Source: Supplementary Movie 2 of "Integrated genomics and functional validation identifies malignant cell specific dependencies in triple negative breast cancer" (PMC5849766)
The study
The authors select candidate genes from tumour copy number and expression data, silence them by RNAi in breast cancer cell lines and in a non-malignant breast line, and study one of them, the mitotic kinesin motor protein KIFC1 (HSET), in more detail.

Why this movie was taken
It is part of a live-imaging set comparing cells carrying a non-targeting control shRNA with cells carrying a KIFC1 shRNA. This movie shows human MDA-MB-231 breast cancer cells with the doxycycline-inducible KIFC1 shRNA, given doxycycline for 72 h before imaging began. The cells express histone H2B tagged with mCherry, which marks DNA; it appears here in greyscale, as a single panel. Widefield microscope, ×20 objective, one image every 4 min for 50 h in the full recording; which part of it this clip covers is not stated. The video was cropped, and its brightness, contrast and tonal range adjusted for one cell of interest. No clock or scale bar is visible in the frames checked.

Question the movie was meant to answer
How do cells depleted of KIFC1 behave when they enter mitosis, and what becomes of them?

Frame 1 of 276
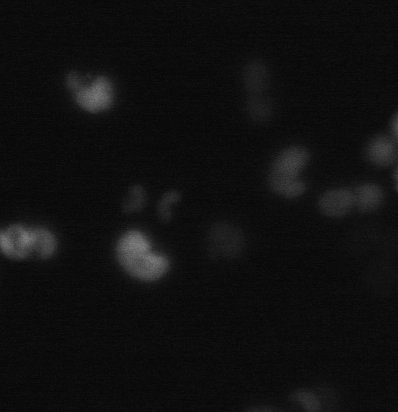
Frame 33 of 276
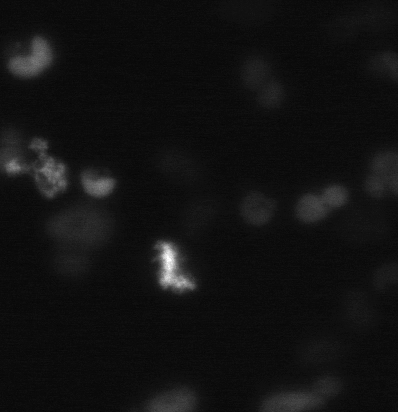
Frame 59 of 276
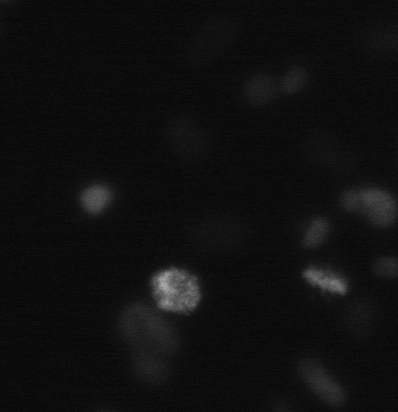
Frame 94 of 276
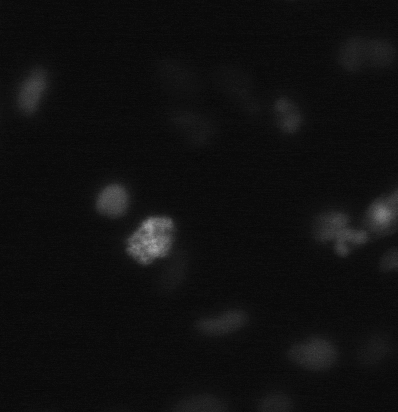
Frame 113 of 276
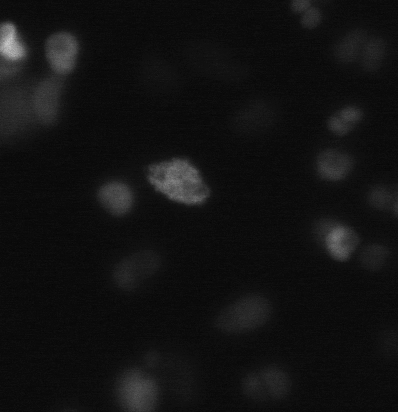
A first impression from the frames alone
One chromosome figure shows a face-on sheet and an edge-on bar together, which suggests two plates joined at an angle. Seen: at frame 40 a broad granular disc carries a dense bent band along one side. At frame 48 a sharp straight bar has a dimmer, broader granular lobe rising from it. Inference: a single flat plate can be face-on or edge-on but not clearly both, so rotation of a bipolar plate explains these frames poorly. Two sheets meeting at an angle are expected when three or more poles share the chromosomes. This is the best H2B-only evidence here for multipolarity, and the notes did not use it. A folded plate, or a plate with a large unaligned group, remains possible.

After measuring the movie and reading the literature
Arrested cell's chromosomes do not form a flat plate
In one breast cancer cell lacking the motor KIFC1, the chromosomes early in a fatal mitotic arrest are not arranged as one flat plate, which fits a spindle with extra poles, but a neighbouring cell with a similar look went on to divide normally in two.

When a spindle has more than two poles, its chromosomes cannot settle into one flat plate; they line up between pairs of poles as joined sheets. Does this arrested KIFC1-depleted cell do that, or is it an ordinary plate with chromosomes still to gather?

The decisive test, pole labels or z-stacks, does not exist for this movie. The substitute I could run, a 3D shape fit, failed one control, as explained below. The claim kept is therefore narrow: in this one cell, the chromosomes early in arrest are not one flat plate.

That much is seen. An L at frames 30-33 opens into a disc with a dense band by frame 40, then becomes a sharp bar with a dim broad lobe at frames 44-48. The bar matches the cell's own earlier edge-on plate, but 16-20% of the signal sits in excess on one side, against 1-2% earlier and 0-1% in the one control cell. Total brightness hardly changes. One flat disc fitted to eight frames leaves 17% of the variance unexplained, against 6% for the earlier plate.

What kind of non-flat shape is not settled. Curved, folded and three-leaved plates all leave about 8-9%, within run-to-run spread; disc plus cloud leaves 9-10%. The fit does pick three leaves for Movie 3's proven tripolar cell. But it also ranks three leaves first for a Movie 2 neighbour that divided in two, so it cannot exclude unaligned chromosomes. Frame 40 alone is fitted best by disc plus cloud.

Outcomes of look-alike cells are split. In Movie 3 a bar with a lobe appears in a cell that is already three-armed and divides in three. In Movie 2 the neighbour's bar with a dim cap becomes a plain plate and divides in two. Its cap is more ragged and smaller, but this partly meets the first reader's refutation condition. A second neighbour shows no such lobe. The target never divides and dies.

I put a multipolar, multi-leaved plate at about 50%, plate plus unaligned chromosomes 23%, a bent two-pole plate 22%. Cause by KIFC1 loss is untested in these few cells.

The paper already labels this movie 'multipolar configuration'; Fig. 5d skips these hours, and Fig. 5e shows a Y in the other cell. Shifting multi-leaved H2B figures, with the same warning about rotation, were published in 2008, and HSET loss is known to give multipolar spindles in this line. The observation is sound, but not the strong H2B-only evidence the first reader took it for.

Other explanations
1. Plate plus a large unaligned chromosome group: about 23%. For: the Movie 2 neighbour shows a bar with a dim cap at f153-161, a plain plate by f165-171 and two daughter masses by f179-180; its cap cannot be told apart by the fit; f40 alone is fitted best this way; the target lobe shrinks as if absorbed. Against: the neighbour's cap is ragged with gaps and smaller (excess 0.02-0.13, area 106-375 px, v 0.16-0.20 and 630-710 px; its dimness lowers the area); target already had a fairly complete plate at f14-18; joint fit on target slightly worse (0.092-0.102).
2. A single curved or folded plate on a two-pole spindle: about 22%. For: curved plate 0.082-0.084 jointly and 0.045 at f45, as good as three-leaf (0.044). Against: needs a strong bend, about 95-105 degrees in the fold fits, lasting about an hour. A fold and a V-shaped tripolar plate look the same in H2B alone.
3. Flat plate rotating during exposure, focus blur or overlap: under 5%. Bar stays sharp over five successive frames, figure flux is conserved, no nucleus is seen overlapping the lobe.

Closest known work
Nearest: PMC2289843 (opened, passages). H2B-GFP movies of multipolar mitoses show tripolar, tetrapolar and 'complex' metaphase configurations that switch repeatedly during a prolonged metaphase; the authors warn that 2D imaging cannot exclude rotation in z. Same: multi-leaved figures changing over time, same ambiguity. Differs: HEK293, no KIFC1 loss, cells exit mitosis. Left as new: only the undisplayed frames of this one cell.
PMC12121739 (opened, passages): HSET knockdown in MDA-MB-231 raises multipolar spindles through failed clustering and pole fragmentation; same cells and gene; plate geometry not found in passages read.
PMC2719800 (opened, passages): tripolar and tetrapolar prometaphases in cancer cells, much rarer at anaphase; no KIFC1 loss.
PMC5748979 (opened, passages): H2B imaging of clustered v multipolar divisions, HSET needed for clustering; other cells.
PMC6422193 (opened, passages): Aurora A inhibition, cells with extra centrosomes; no plate-geometry match.
PMC5474744 (search opening only): mitotic delay fragments centrosomes, HSET clusters the pieces.

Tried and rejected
Joint rigid 3D fit as a test against an unaligned cloud: rejected, because it gave the same ranking for a neighbour that divided in two. Fit as a pole counter: rejected, since models overlap within run-to-run spread and f40 alone prefers disc plus cloud. Earlier statement that a two-leaf fold is best: withdrawn, since a repeat gave curved plate best (0.082 v fold 0.090). Otsu bright/dim split: includes blur halo and, after f50, a neighbour; replaced by one-sided excess, which cannot detect a symmetric Y (0.01 in Movie 3 frame 30), so low values at f51-54 do not exclude multipolarity. Automatic tracking after f90 lost the cell; replaced by a guided montage. A second neighbour (f48-82) shows a plate with small stray pieces and no comparable lobe, then divides in two. No defocus model.

